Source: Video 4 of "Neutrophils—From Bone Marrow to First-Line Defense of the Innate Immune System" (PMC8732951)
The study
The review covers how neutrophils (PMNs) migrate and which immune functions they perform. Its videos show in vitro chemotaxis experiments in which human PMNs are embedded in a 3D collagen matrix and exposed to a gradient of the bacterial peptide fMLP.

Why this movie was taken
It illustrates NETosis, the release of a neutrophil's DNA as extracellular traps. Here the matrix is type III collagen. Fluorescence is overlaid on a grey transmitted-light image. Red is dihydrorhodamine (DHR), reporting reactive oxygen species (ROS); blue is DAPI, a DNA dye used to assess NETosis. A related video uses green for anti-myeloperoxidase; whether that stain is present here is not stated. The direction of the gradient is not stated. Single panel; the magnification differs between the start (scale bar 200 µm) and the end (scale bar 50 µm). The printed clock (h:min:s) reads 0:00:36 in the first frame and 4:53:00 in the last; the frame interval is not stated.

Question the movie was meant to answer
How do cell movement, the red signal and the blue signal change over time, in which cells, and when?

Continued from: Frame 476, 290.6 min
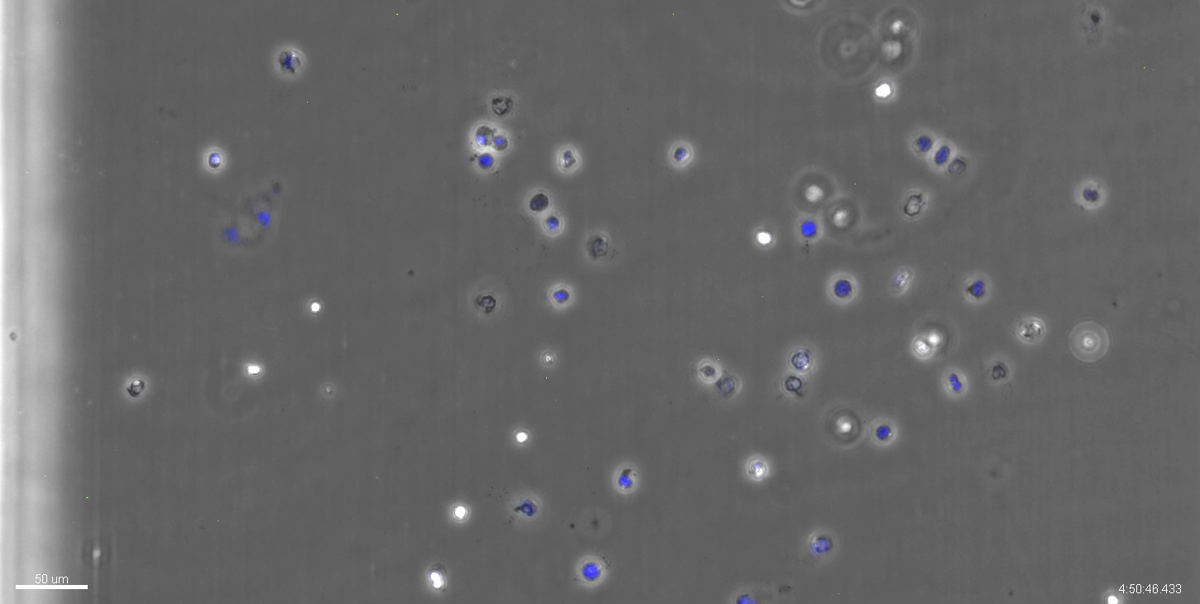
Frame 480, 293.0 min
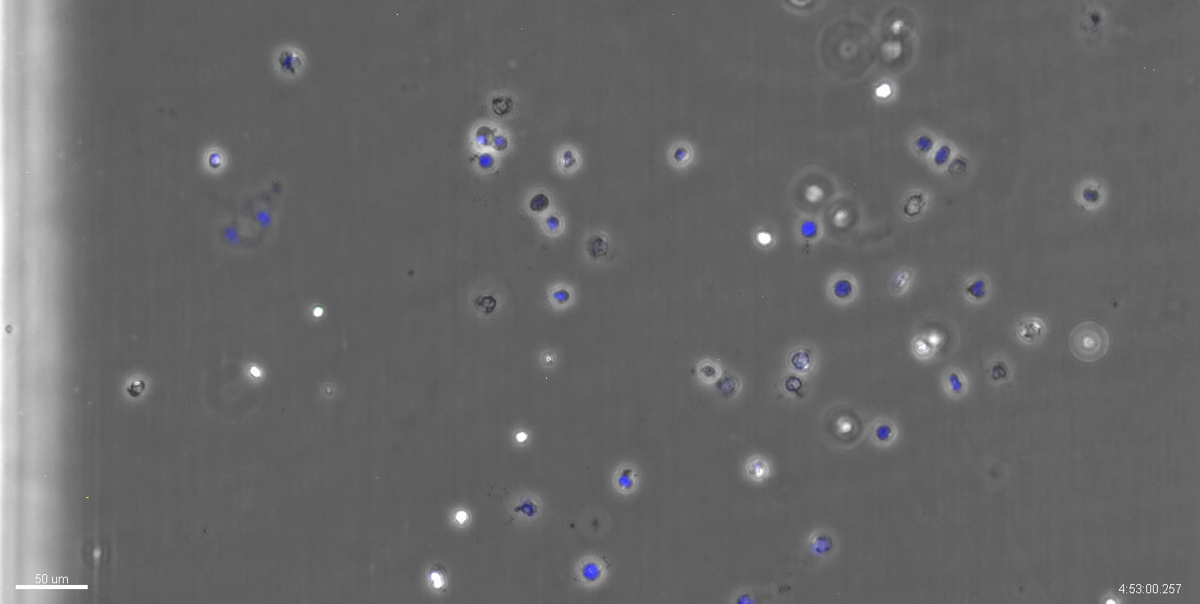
The neutrophils have reached a quiet end state: over these last two minutes none newly loses refractility, gains DAPI or shows DHR signal. Most are immobile, permeable cells with DNA still confined. The remaining phase-bright, DAPI-negative bodies probably still have intact membranes, but could be living or early apoptotic cells.

Three compact bodies toward the near wall shift only about 2–4 µm, all roughly the same way, and one two-lobed body tilts without changing shape. This shared movement favours passive drift of loosely held cells over the residual motility I left open earlier.

Across the movie, patchy DHR signal accompanies early crawling and spreading, then travel winds down before most cells stain with DAPI from about 1:35 on the clock. High DHR did not predict early staining, and many late deaths lacked visible DHR. Without visible DNA spreading, NETosis remains possible for the early disc-filling cells, while necrosis or late apoptosis better fits the lobed ones.

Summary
Neutrophils crawl by actin-driven protrusion and myosin contraction, make ROS through NADPH oxidase, and can die in several ways. DAPI stains their DNA once membranes leak. At 0:00:36 on the printed clock most cells were compact, with only scattered DHR or DAPI signal. Travel was greatest at the start: around the clusters over half the trackable cells moved more than 12 µm per 8 min in the first quarter hour, a third to about 0:34, a sixth around 1:00 and one in twenty after 1:06; it ended by about 1:45. Meanwhile cells spread and reshaped, and DHR signal rose to a maximum around 1:20–1:40, then disappeared almost entirely by 2:25. Few cells gained DAPI before 1:30; one that had been crawling rounded at 0:51, paled and stained from 1:02. From about 1:34 cells failed in place, typically rounding, losing refractility, then gaining DAPI. The delay from darkening to staining ranged from one or two minutes to about an hour. By 4:53 nearly all cells were immobile, many were DAPI-positive, some older DAPI signals had faded, and a few phase-bright cells still excluded the dye. No DNA visibly spread beyond a cell, although two large DNA-bearing objects were there from the start.

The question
Largely answered for the population: movement comes first, DHR peaks as travel ends, and DAPI uptake follows (0:35, 1:30 and 2:37 frames), then a quiet, DHR-negative state (4:53). Within single cells it is less clear. The central-right cell showed DHR, then DAPI spreading from about 200 to 300 µm², then a third label over it, possibly myeloperoxidase; it is the best NETosis candidate. Many other cells carried DHR before rounding, but some had little or none, and the strongest DHR cell stained only around 2:48. Phase-bright optics can hide DHR. NET release is not demonstrated. Headings in the first 20 minutes were evenly spread, so directed migration is not evident; the gradient direction is unknown. In other experiments with this assay, type III collagen shortened migration and brought ROS forward, with half-maximal NETosis at about 186 min (PMC8589351).

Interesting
1. DAPI loss is selective. Cells that filled quickly with DAPI between 1:34 and 2:55 keep less than a tenth of their peak by 4:53, and much of the U-shaped object fades, while compact, slowly stained nuclei keep three-quarters or more under the same illumination. Loosened chromatin may disperse or be digested; bleaching alone should be less selective. Fairly sure of the difference, unsure of the cause. Test with DNase inhibition, reduced exposure and z-stacks.

2. Loss of refractility precedes DNA staining, with a variable delay. Cytoplasm may leak or condense before dye reaches DNA, or nuclear barriers may fail later. Fairly sure of the order, unsure of the cause. Test with a cytosolic dye, an impermeant DNA dye and nuclear-envelope and caspase reporters.

3. Two kinds of death run side by side. Some cells fill with DAPI within 8–13 min, to about 11–15 µm; others become dark discs or lobed bodies whose compact nuclei stain over 30 min to two hours. The first kind resembles NETosis halted before release, the second necrosis or apoptosis, with intermediates late on. Tentative, from about two dozen cells. Test with citrullinated histone and elastase staining, PAD4, oxidase or caspase inhibitors, and controls without fMLP.

